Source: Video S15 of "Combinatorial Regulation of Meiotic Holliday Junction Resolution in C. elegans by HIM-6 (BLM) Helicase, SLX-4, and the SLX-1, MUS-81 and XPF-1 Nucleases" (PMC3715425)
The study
The authors combine worm mutants lacking DNA-cutting enzymes (SLX-1, MUS-81, XPF-1), the scaffold protein SLX-4 or the helicase HIM-6/BLM, and ask what each does in processing the DNA links made between chromosomes during meiotic recombination. They use progeny counts, fixed germlines and live imaging.

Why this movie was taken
It is one of a set following chromosomes live in wild-type, single-mutant and double-mutant embryos. This one is the slx-1 single mutant, a null allele lacking the SLX-1 nuclease; the caption says it covers meiosis I and II. Chromosomes are marked by an integrated histone H2B::GFP fusion (his-11::GFP), shown in white on black. There is one panel. The embryo was dissected into isotonic growth medium, mounted on an agarose pad and imaged by widefield microscopy. For these recordings the paper gives an interval of 10 or 30 s; the printed clock runs from 0' 00" to 38' 30" over 79 frames, so about 30 s here. No scale bar is visible.

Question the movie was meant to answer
How do the chromosomes move and separate over time in an embryo without SLX-1?

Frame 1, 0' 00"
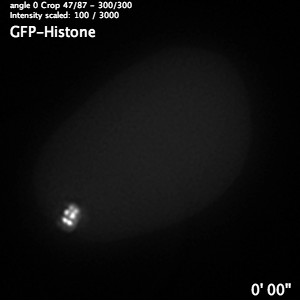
This is a newly ovulated C. elegans oocyte, probably already fertilised, carrying its maternal chromosomes through two very unequal divisions. Normally six homologue pairs, each joined by a crossover and sister cohesion, line up as bivalents on a small spindle without centrosomes. The spindle sits at the cortex, usually at the future anterior end. It turns from parallel to perpendicular to the cortex, separase cuts cohesin along part of each bivalent, and homologues part. One set goes into the first polar body; meiosis II then separates sisters and makes a second.

Cohesin removal frees homologues only if the DNA joints made during recombination have already been resolved. SLX-1, working with SLX-4, is one nuclease that can cut them. Joints left uncut in this mutant could appear as chromatin bridges or lagging chromosomes at anaphase.

The chromosomes are now condensed and most likely at metaphase I: H2B::GFP marks a tight cluster of two-lobed bodies near one end of the egg, as expected of bivalents whose halves face opposite poles. The clearest pair lies roughly along the nearby cortex, suggesting that the spindle has not yet rotated. Overlap in this view prevents a count of six, and no sperm chromatin is evident.

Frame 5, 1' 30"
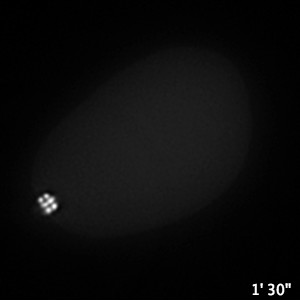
The meiosis I spindle is probably rotating and drawing itself against the end of the egg, which sets up the very unequal first division. The chromosomes move together as one compact unit, shifting several micrometres toward the tip. Their paired lobes, which lay roughly along the tip cortex at first, swing through about 70 degrees, mostly after 0' 30", and now point toward it. This supports the earlier reading that the spindle had not yet rotated. In other *C. elegans* work, activation of the anaphase-promoting complex triggers this turn, and dynein pulls one pole to the cortex as the spindle shortens. Microtubules are unlabelled here, so spindle motion is inferred from the chromosomes.

Three side-by-side pairs are now resolved, probably bivalents, with the rest likely overlapped. Their lobes remain close together, so anaphase I has not clearly begun. Without SLX-1, chromosome alignment and reorientation look orderly, but joint resolution has not yet been tested.

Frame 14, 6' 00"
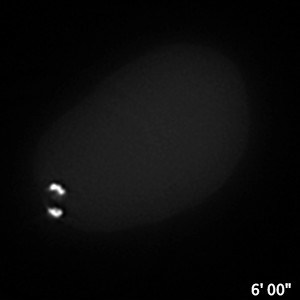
Homologues are now separating in anaphase I, and the joints that SLX-1 might have cut do not visibly hold them together. By 2' 30" H2B::GFP marks two parallel plates, about 2.3 µm apart (assuming a 50 µm egg). They part steadily to nearly 5 µm by 5' 30", then hardly further by 6' 00". Both sets stay compact, with no clear chromatin bridge or laggard; a faint haze borders the inner set at 6' 00" but does not span the gap. Separase has presumably opened the arms, and most joints have been resolved, perhaps by XPF-1 with HIM-6/BLM, a pathway parallel to SLX-1 and MUS-81 (PMC6007928). Fine DNA threads without enough histone could still escape detection. In other *C. elegans* work, central-spindle microtubules push the sets apart after an early poleward phase.

Between 4' 30" and 6' 00" the separation axis swings by roughly 50 degrees, mainly because the outer set shifts 4–5 µm sideways along the cortex while the inner set moves little. Cortical contraction during polar-body formation could cause this, as could rotation of the embryo. Without a membrane marker, extrusion cannot be confirmed.

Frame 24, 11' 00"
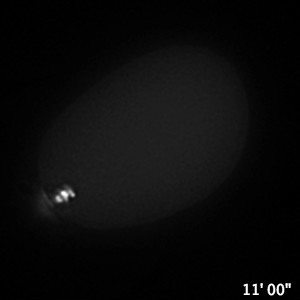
The egg has finished meiosis I and is probably building its second spindle, going straight on without an interphase. The line joining the two sets turns by about 30 degrees more up to 7' 00", then swings back. The outer homologue set blurs and by 9' 30" lies at or just beyond the edge of the egg cytoplasm, most likely in the first polar body, which strengthens the case for extrusion. Its dimness is probably mostly defocus.

The retained set is a tight bar at 7' 30", then loosens. By 9' 30" H2B::GFP resolves four condensed bodies in an arc, probably sister-chromatid pairs, with others likely out of focus. At 10' 00" they form a partial ring, and by 11' 00" they gather into a closer cluster, consistent with microtubules regrouping them in prometaphase II.

The outer set carries a taper from 6' 30" to 8' 00". At 7' 00" it nearly meets a faint haze on its partner; by 8' 00" it lies more along the egg margin. It could be blurred or trailing chromatin, or the edge of the forming polar body, so a thin transient link cannot be excluded. No continuous bright bridge persists, and the retained chromosomes then spread freely, so without SLX-1 homologue separation looks complete at this resolution.

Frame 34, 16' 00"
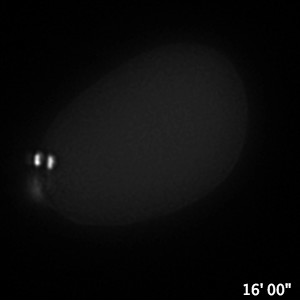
The egg has entered anaphase II: sister chromatids now part, giving one set to the second polar body and keeping one. Through 12' 30" the chromosomes form an elongated cluster pointing toward the first polar body. By 13' 30" they resemble a rosette, perhaps a metaphase plate seen nearly face-on, and by 14' 30" they have become two parallel plates beside that polar body, at the cortex. The plates separate across the cortex, so the spindle has probably rotated again and moved sideways to a free stretch of membrane.

Separase presumably cleaves the cohesin that was protected between sisters through meiosis I. The gap then grows by roughly a third by 16' 00", as central-spindle microtubules probably push the sets apart.

H2B::GFP shows no bridge or laggard between the plates. Without SLX-1, any remaining sister links do not visibly hinder separation, although thin DNA threads could be missed. The faint haze reaching from the first polar body toward the outer plate lies outside this gap and is probably defocused signal.

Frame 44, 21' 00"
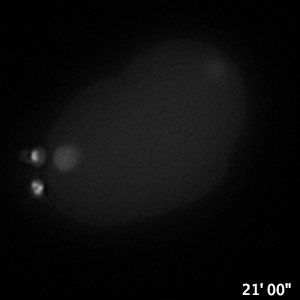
The egg has finished meiosis II and its retained chromatids are becoming the maternal pronucleus. H2B::GFP shows a lumpy cluster at 17' 00", separate granules by 18' 30", a mottled sphere by 20' 00" and a larger, smoother one by 21' 00". Chromatin is decondensing inside a presumably re-formed nuclear envelope that swells by import, and its signal dims as histone spreads through more volume. Meanwhile the nucleus moves off the cortex.

The outer sister set stays condensed within a round halo, probably the second polar body. The first comes back into focus with distinct condensed bodies, confirming that its dimness was defocus.

A faint round signal appears near the opposite end by 20' 00", most likely the sperm pronucleus; this supports fertilisation and the anterior assignment. Opposing shallow furrows at 21' 00" suggest early pseudocleavage, an actomyosin contraction accompanying polarisation.

No lasting bridge links pronucleus and polar bodies, so without SLX-1 both divisions look complete at this resolution.

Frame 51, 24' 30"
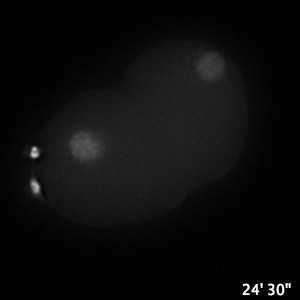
The one-cell embryo is now establishing its anterior-posterior axis while both pronuclei grow. The pseudocleavage furrows deepen, especially on one flank, and the opposite furrow shifts toward the anterior. In other *C. elegans* work, cues from the sperm centrosomes weaken the posterior cortex, and actomyosin flows anteriorly with the anterior PAR proteins; that flow probably acts here.

The maternal pronucleus moves about 5 µm inward, assuming a 50 µm egg, and enlarges. This slow pace fits early migration helped by cytoplasmic flow, before fast dynein-driven travel. The sperm pronucleus sharpens and approaches its partner's size while staying near the posterior cortex, strengthening its identification, though refocusing contributes.

By 24' 00", H2B::GFP turns granular in the maternal pronucleus, perhaps early chromosome condensation for mitosis, though focus also changes. The second polar body's halo becomes a crescent, then disappears around a compact, two-lobed mass by 23' 30", suggesting chromatin compaction or rotation. Without SLX-1, meiosis has yielded a single, bridge-free maternal pronucleus.

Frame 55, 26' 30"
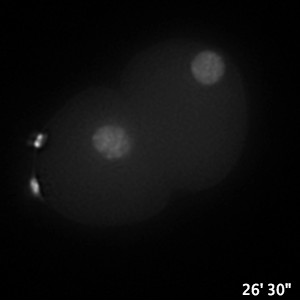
The maternal pronucleus is now heading for its partner, and it speeds up. It travels about 6 µm toward the middle (assuming a 50 µm egg), more than a third of that in the last 30 s, while the sperm pronucleus stays near the posterior cortex. In other *C. elegans* work, dynein pulls the maternal pronucleus along sperm-centrosome microtubules, so it may be coming within their reach. Both nuclei enlarge, presumably by import. Their mottled H2B::GFP gives only weak support for early condensation.

The pseudocleavage furrows persist, and the less indented one deepens and shifts anteriorly, as expected of continuing cortical flow.

The two-lobed polar body slides 2–3 µm along the anterior surface while the other stays put. This fits other *C. elegans* work, in which the first polar body is fixed in the eggshell's proteoglycan layer and the second is mobile in the layer around the embryo (PMC5603424). A faint thread, already detectable before they part, still joins them and lengthens. It could be stretched chromatin, membrane or the lit embryo edge, so a fine link between the discarded sets cannot be excluded. None reaches the pronucleus.

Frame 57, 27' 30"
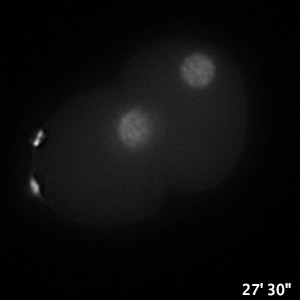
The pronuclei have entered rapid convergence, which brings the two parental genomes together for the first mitosis. The maternal pronucleus travels about 6 µm toward its partner (assuming a 50 µm egg), and its pace roughly doubles, from about 2 to 4 µm per 30 s. This strengthens the earlier guess that dynein on the nuclear envelope has engaged sperm-centrosome microtubules. The sperm pronucleus also leaves the posterior cortex, moving about 2 µm anteriorly, mostly in the last 30 s, perhaps as its asters push or are pulled inward. The space between the nuclei shrinks from about 19 to 11 µm.

The maternal pronucleus becomes elongated across its path, which could reflect uneven pulling, although its edge is blurred. Its H2B::GFP stays mottled without distinct chromosomes, so clear condensation is not yet evident. The pseudocleavage furrows persist.

The thread between the polar bodies now curves with the embryo's anterior margin and continues as an outline beyond them, favouring cell edge over a chromatin link.

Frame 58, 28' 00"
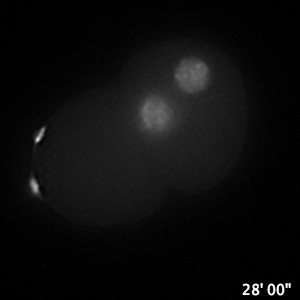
The pronuclei are about to meet in the posterior half, where *C. elegans* pronuclei normally join before moving to the centre together. The maternal pronucleus covers about 5 µm in 30 s (assuming a 50 µm egg), its fastest step so far, while the sperm pronucleus moves about 1.5 µm toward it. The space between them shrinks from about 11 to 4 µm. Continued acceleration toward the partner fits dynein hauling the maternal nucleus along sperm-aster microtubules better than cytoplasmic flow, although the asters are unlabelled.

The sperm pronucleus now shows a few brighter H2B::GFP clumps, perhaps prophase condensation, but no separate chromosomes. The maternal one is too blurred to compare, so its lasting elongation remains uncertain evidence of pulling.

The pseudocleavage furrows have not yet relaxed. The two-lobed polar body narrows to a streak along the surface, probably by turning. Without SLX-1, the maternal pronucleus travels as one body, with no visible chromatin trailing behind.

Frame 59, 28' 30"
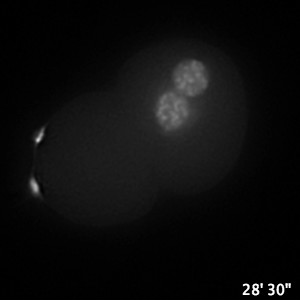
The pronuclei now meet in the posterior half, placing the two parental genomes side by side for the first mitosis. The maternal pronucleus moves only about 3.5 µm (assuming a 50 µm egg) and the sperm pronucleus less than 1 µm, closing the gap until their edges touch. The maternal path runs somewhat to one side of its partner's centre, perhaps because dynein is drawing it toward an unlabelled centrosome flanking the sperm nucleus.

H2B::GFP now resolves short, winding threads in the maternal pronucleus and coarser clumps in the sperm one, better evidence that both genomes are condensing in prophase. Refocusing sharpens the maternal threads, so condensation need not have happened within 30 s. With its edge now clear, the maternal elongation looks real rather than blur. Each genome keeps its own boundary, so the nuclei have met without mixing.

The pseudocleavage furrows look shallower, especially on one flank, suggesting that cortical contraction is starting to relax.

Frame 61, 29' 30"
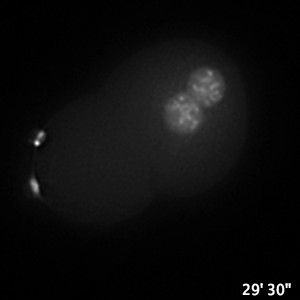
The joined pronuclei carry on with prophase, packing both genomes into chromosomes for the first mitosis. H2B::GFP first sharpens in the maternal pronucleus, and by 29' 30" the sperm pronucleus also shows separate short rods against dimmer nucleoplasm. Finding this in both nuclei makes condensation more convincing than refocusing alone. The two genomes still keep their own boundaries.

The pair has not started centring. Until 29' 00" both nuclei move about 1.5 µm farther posteriorly (assuming a 50 µm egg); in the next 30 s they shift about 2 µm sideways with almost no net progress along the long axis. The polar bodies hold their place, so this is not embryo drift. Uneven pulling on the unlabelled asters, or cytoplasmic flow as the cortex relaxes, could cause it. The maternal pronucleus rounds up, as expected if the force stretching it during migration has eased.

The pseudocleavage furrows become shallower, one almost flattening, so cortical relaxation is now clearer. The second polar body shows two lobes again, supporting the idea that it had merely turned.

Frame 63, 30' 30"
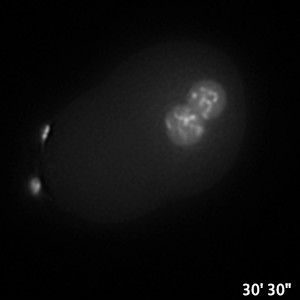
The embryo is relaxing its pseudocleavage cortex while both genomes continue prophase. By 30' 30" the remaining furrow has smoothed into an almost even outline, as expected when actomyosin tension falls after the polarising flow. The anterior margin also draws back by 1–2 µm (assuming a 50 µm egg). The two-lobed polar body moves with it while the other stays put, as expected if only the second lies in the layer next to the embryo and the first is fixed in the eggshell (PMC5603424).

The joined pronuclei keep shifting sideways, by about 2.5 µm, now with a slight anterior component. This could be the start of centring, driven by pulling on unlabelled asters, or cytoplasm carried along as the cortex relaxes. The pair shows no net turn. If the centrosomes flank their junction, as is usual, the complex still has to rotate roughly 70 degrees to align the spindle.

In both nuclei H2B::GFP marks curved threads, in the sperm pronucleus especially clear against dimmer nucleoplasm, consistent with ongoing condensation. Separate boundaries indicate that the genomes have not mixed.

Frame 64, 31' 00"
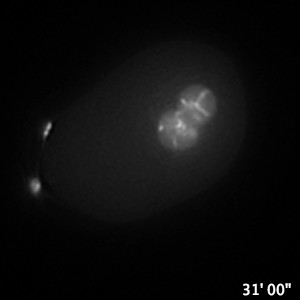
The joined pronuclei are now centring, carrying both genomes from the posterior half toward the middle, where the first spindle normally forms. The sperm pronucleus moves about 2.5 µm and the maternal one about 2 µm (assuming a 50 µm egg), almost straight toward the anterior. This makes the earlier centring reading more likely than cortical backflow, especially as the last trace of the pseudocleavage furrow has flattened. Dynein pulling on the unlabelled aster microtubules is the probable driver. The pair barely turns, so the expected rotation still lies ahead.

The nuclei press closer and the notch between them fills in, though H2B::GFP haze still fills each nucleus well above the cytoplasm, suggesting that the envelopes still hold.

In the sperm pronucleus, the curved threads give way to straighter rods that meet like a Y. Chromosomes may be shortening and stiffening in late prophase, but nuclear rotation or a new focal plane could also explain the new pattern. Maternal chromosomes are less sharply resolved.

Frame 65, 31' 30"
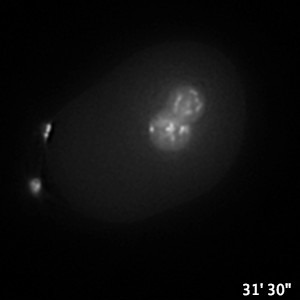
The joined pronuclei keep centring: both move roughly 2 µm mainly anteriorly (assuming a 50 µm egg), about the same pace as in the previous 30 s, while the polar bodies stay put. This supports sustained pulling, probably by dynein on unlabelled aster microtubules. The pair still lies posterior to the egg's middle and has barely turned, so the expected rotation has not begun.

Condensation probably continues in both genomes. In the maternal pronucleus, H2B::GFP keeps the same bright spot at the anterior edge and the same central clump while a neighbouring clump sharpens, so this nucleus has not rolled noticeably. In the sperm pronucleus, the Y is replaced by short pieces around the periphery. Such a quick change favours nuclear turning or a new focal plane over the chromosome stiffening suggested earlier.

Nuclear haze remains above the cytoplasm and a waist still separates the nuclei, so envelope breakdown is not evident.

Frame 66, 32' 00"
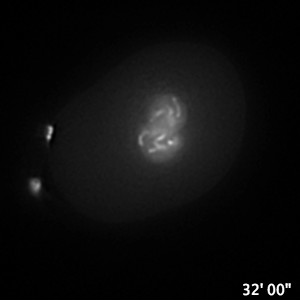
The joined pronuclei are now rotating while they centre, the turn that should line up the first spindle with the anterior-posterior axis. The sperm pronucleus moves about 4 µm almost straight anteriorly (taking the full-length egg as 50 µm), while the maternal one moves about 3 µm, slightly sideways, so both speed up. As the rear nucleus gains on its partner, the line joining them swings 15–20 degrees away from the embryo's long axis. If the unlabelled centrosomes flank the junction, this swings them toward that axis. The polar bodies barely shift, so whole-embryo rotation is unlikely. Dynein pulling unequally on the two asters is a plausible driver, and much of the turn remains.

The embryo's anterior margin has drawn back 3–4 µm since 29' 30", leaving the first polar body behind in the shell and shortening the embryo in which the pair is centring.

H2B::GFP now marks smooth curved rods in both nuclei, well-defined late-prophase chromosomes. The spot at the maternal anterior edge becomes a hooked rod, probably one chromosome turning into view or focus. The waist fills in further, but nuclear haze stays above the cytoplasm, so envelope breakdown is still not evident.

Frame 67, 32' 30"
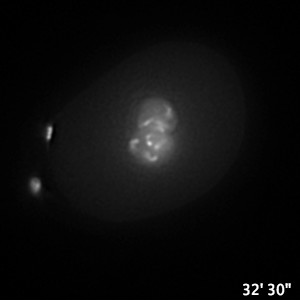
The joined pronuclei have nearly reached the egg's middle, but their turn has slowed. Both move about 2–2.5 µm, mainly anteriorly (assuming a 50 µm egg), roughly half the previous pace, and the pair lies within a few micrometres of the centre. The line joining them swings only about 5 degrees more. If the unlabelled centrosomes flank the junction, roughly 40 degrees of rotation remain. Dynein pulling on the asters may become more balanced as the complex nears the centre, though out-of-plane turning could hide some rotation.

In the sperm pronucleus, H2B::GFP rods now lie along the posterior edge and the junction, leaving the middle clearer, consistent with late-prophase chromosomes near the envelope. The maternal hooked rod keeps its anterior place while the others change pattern, probably through nuclear turning or focus.

The waist between the nuclei is distinct again, so its earlier filling-in was probably a matter of view, not merging. Nuclear haze persists, suggesting both envelopes still hold.

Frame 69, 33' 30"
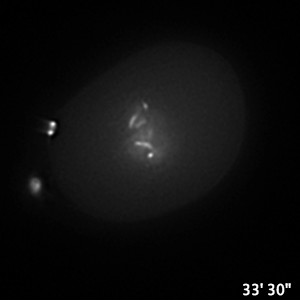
The embryo has passed from prophase into prometaphase: both pronuclear envelopes have probably become permeable, letting spindle microtubules reach the chromosomes. At 33' 00" the nuclei still hold a rounded, dimmer H2B::GFP haze, but by 33' 30" it has fallen almost to cytoplasmic level and their outlines are lost. Over the same 30 s the distant anterior cytoplasm brightens by roughly a sixth, and sharp rods remain, so defocus or bleaching cannot explain the loss; unbound histone has most likely leaked out. A faint haze lingers around the maternal set, whose nucleus was already the brighter one before breakdown. Elsewhere in *C. elegans*, disassembly is finished only at the metaphase-to-anaphase transition (PMC7544505), so complete membrane removal cannot be inferred.

Rotation has also picked up again: the sperm set moves about 4 µm anteriorly (taking the full-length egg as 50 µm), the maternal one much less, and the line joining them swings roughly 25 degrees. Perhaps 20 degrees remain before flanking centrosomes would align with the long axis.

The condensed rods lie at varied angles, with end-on ones probably appearing as dots. The parental genomes still form separate groups, without a metaphase plate.

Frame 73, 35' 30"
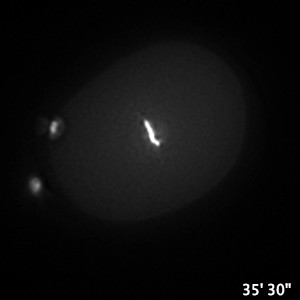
The embryo has reached metaphase of its first mitosis, with both parental genomes on one spindle. H2B::GFP rods still sit in two scattered groups at 34' 00", with haze lingering around the maternal set. By 34' 30" the haze has mostly faded and the rods lie parallel in neighbouring rows. They merge into a kinked bar at 35' 00" and a thin plate, about 6–7 µm long (assuming a 50 µm egg), by 35' 30". Congression is therefore mostly done within a minute, probably by microtubules from both poles balancing their pull. *C. elegans* chromosomes are holocentric, carrying kinetochore along their length, so whole rods lie flat in the plate.

The plate stands at the egg's centre, nearly perpendicular to its long axis, so the unlabelled spindle should lie along that axis; centring and rotation look complete. One end stays hooked, perhaps from plate curvature or one incompletely aligned chromosome. Without SLX-1, no chromosome is visibly left off the plate, and sisters have not separated.

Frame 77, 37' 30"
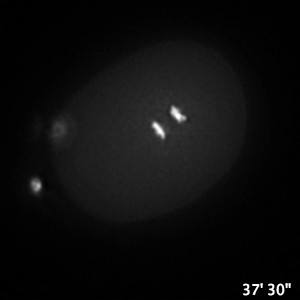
The embryo has entered mitotic anaphase, splitting the combined parental genomes into two sister sets while the spindle moves off-centre. The hooked plate straightens by 36' 00", consistent with completed alignment, then thickens at 36' 30", perhaps as sisters start to part. By 37' 00", H2B::GFP marks two parallel plates about 3.7 µm apart (taking the full-length egg as 50 µm), widening to about 5 µm by 37' 30". Separase has presumably cut the sister cohesin.

Before splitting, the plate moves about 3 µm posteriorly, and the midpoint between the sister sets continues that way. In other *C. elegans* work, stronger cortical dynein pulling at the posterior displaces the spindle, producing unequal daughters. The posterior set also travels farther after the split, as such pulling predicts. The separation axis swings about 15 degrees, perhaps spindle rocking, though two time points cannot show oscillation.

Without SLX-1, no bridge or laggard is visible at this first mitosis, and no cleavage furrow has appeared. The second polar body's dim ring is probably defocus.

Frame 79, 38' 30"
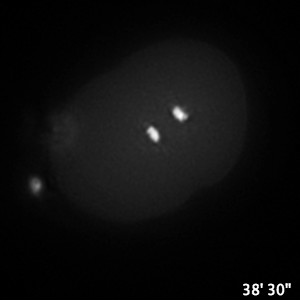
The embryo is in late anaphase and is probably starting to divide. The sister sets move from about 5 to 7 µm apart (taking the full-length egg as 50 µm) at a fairly steady pace, and shallow indentations appear on both flanks, clearer on one. Their plane crosses the gap between the sets, toward its anterior side. In other *C. elegans* work, central-spindle and astral cues activate RhoA there, and actomyosin contracts into a ring.

The posterior set barely advances while the anterior one moves about 1.5 µm, so the spindle midpoint no longer shifts posteriorly; posterior pulling may be easing. The axis ends almost where it began, so the data do not support sustained rocking. Both sets become shorter and thicker, perhaps gathering toward their poles, but H2B::GFP shows no decondensation yet.

No bridge or laggard spans the gap. Without SLX-1, both meiotic divisions and this mitotic separation look orderly here, consistent with other enzymes resolving most joints. Thin DNA threads could be missed, and cytokinesis is unfinished when the movie ends.

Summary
A fertilised egg without SLX-1 completes two unequal meiotic divisions, unites the parental genomes and starts its first mitosis. Meiosis I chromosomes reorient toward the cortex by 1' 30" and separate into two compact sets from 2' 30", reaching about 5 µm apart by 6' 00". The outer set probably enters the first polar body, and the retained set regroups by 11' 00". Presumed sister chromatids form separate plates by 14' 30", leaving a second polar body and one maternal pronucleus, which decondenses by 21' 00".

During pseudocleavage, the maternal pronucleus accelerates posteriorly, probably hauled by dynein along sperm-aster microtubules, and meets the sperm pronucleus at 28' 30". Both genomes condense while the pair centres and rotates. Nuclear H2B::GFP haze falls at 33' 30" as the cytoplasm brightens, strong evidence that unbound histone escapes through permeable envelopes. Chromosomes align by 35' 30", and sister sets are apart by 37' 00", as the spindle shifts posteriorly. Shallow furrows appear by 38' 30", with cytokinesis unfinished. Spindle forces and cohesin cleavage are inferred; only chromatin is labelled.

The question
The movie answers the question clearly for gross chromosome movement, but only partly for SLX-1's role. Two sets part at both meiotic anaphases (2' 30"–6' 00" and 14' 30"–16' 00") without a persistent bridge or laggard. A taper on the outer set at 6' 30"–8' 00" nearly meets its partner and remains ambiguous. Retained chromosomes later spread freely, and one pronucleus forms by 21' 00". Mitotic anaphase (37' 00"–38' 30") also looks clean.

The companion wild-type movie follows the same sequence, with about 12 minutes between the two anaphases in both; it too shows a chromatin body lying briefly between the first polar body and the retained set. In the slx-1; xpf-1 double mutant, chromatin signal is stronger between the separating sets. SLX-1 is therefore not visibly essential for separation in this embryo; other enzymes probably resolve most joints, as expected if XPF-1 with HIM-6/BLM works in parallel to SLX-1 and MUS-81 (PMC6007928). One focal view of one embryo cannot exclude thin DNA threads, missegregation of individual chromosomes or occasional failures.

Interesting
1. Haze lingers around the maternal set at 33' 30"–34' 00". Its envelope could become permeable later, but the maternal nucleus was already brighter beforehand, wild type shows a similar lag, and focus could differ. Confidence in uneven permeabilisation is low. Labelled nucleoporins, lamin and a freely diffusing nuclear protein, imaged in three dimensions, would test this.

2. The joined pronuclei move about 1.5 µm posteriorly between 28' 30" and 29' 00", then about 2 µm sideways by 29' 30", before centring, while pseudocleavage furrows relax. Cytoplasmic flow or uneven aster pulling could cause this. The movement is fairly certain, its cause is not. Tracking yolk granules, myosin and centrosomes together, then reducing cortical contractility or dynein, would separate these explanations.

3. The polar bodies are differently anchored: the anterior margin draws back 3–4 µm between 29' 30" and 32' 00", and the second moves with it while the first stays put. This matches other work, in which the first is fixed in the eggshell's proteoglycan layer and the second is mobile next to the embryo (PMC5603424). The thread between them, visible from about 22' 30", follows the embryo margin and is probably an edge or membrane, with low to moderate confidence. Membrane and DNA markers together would identify it.

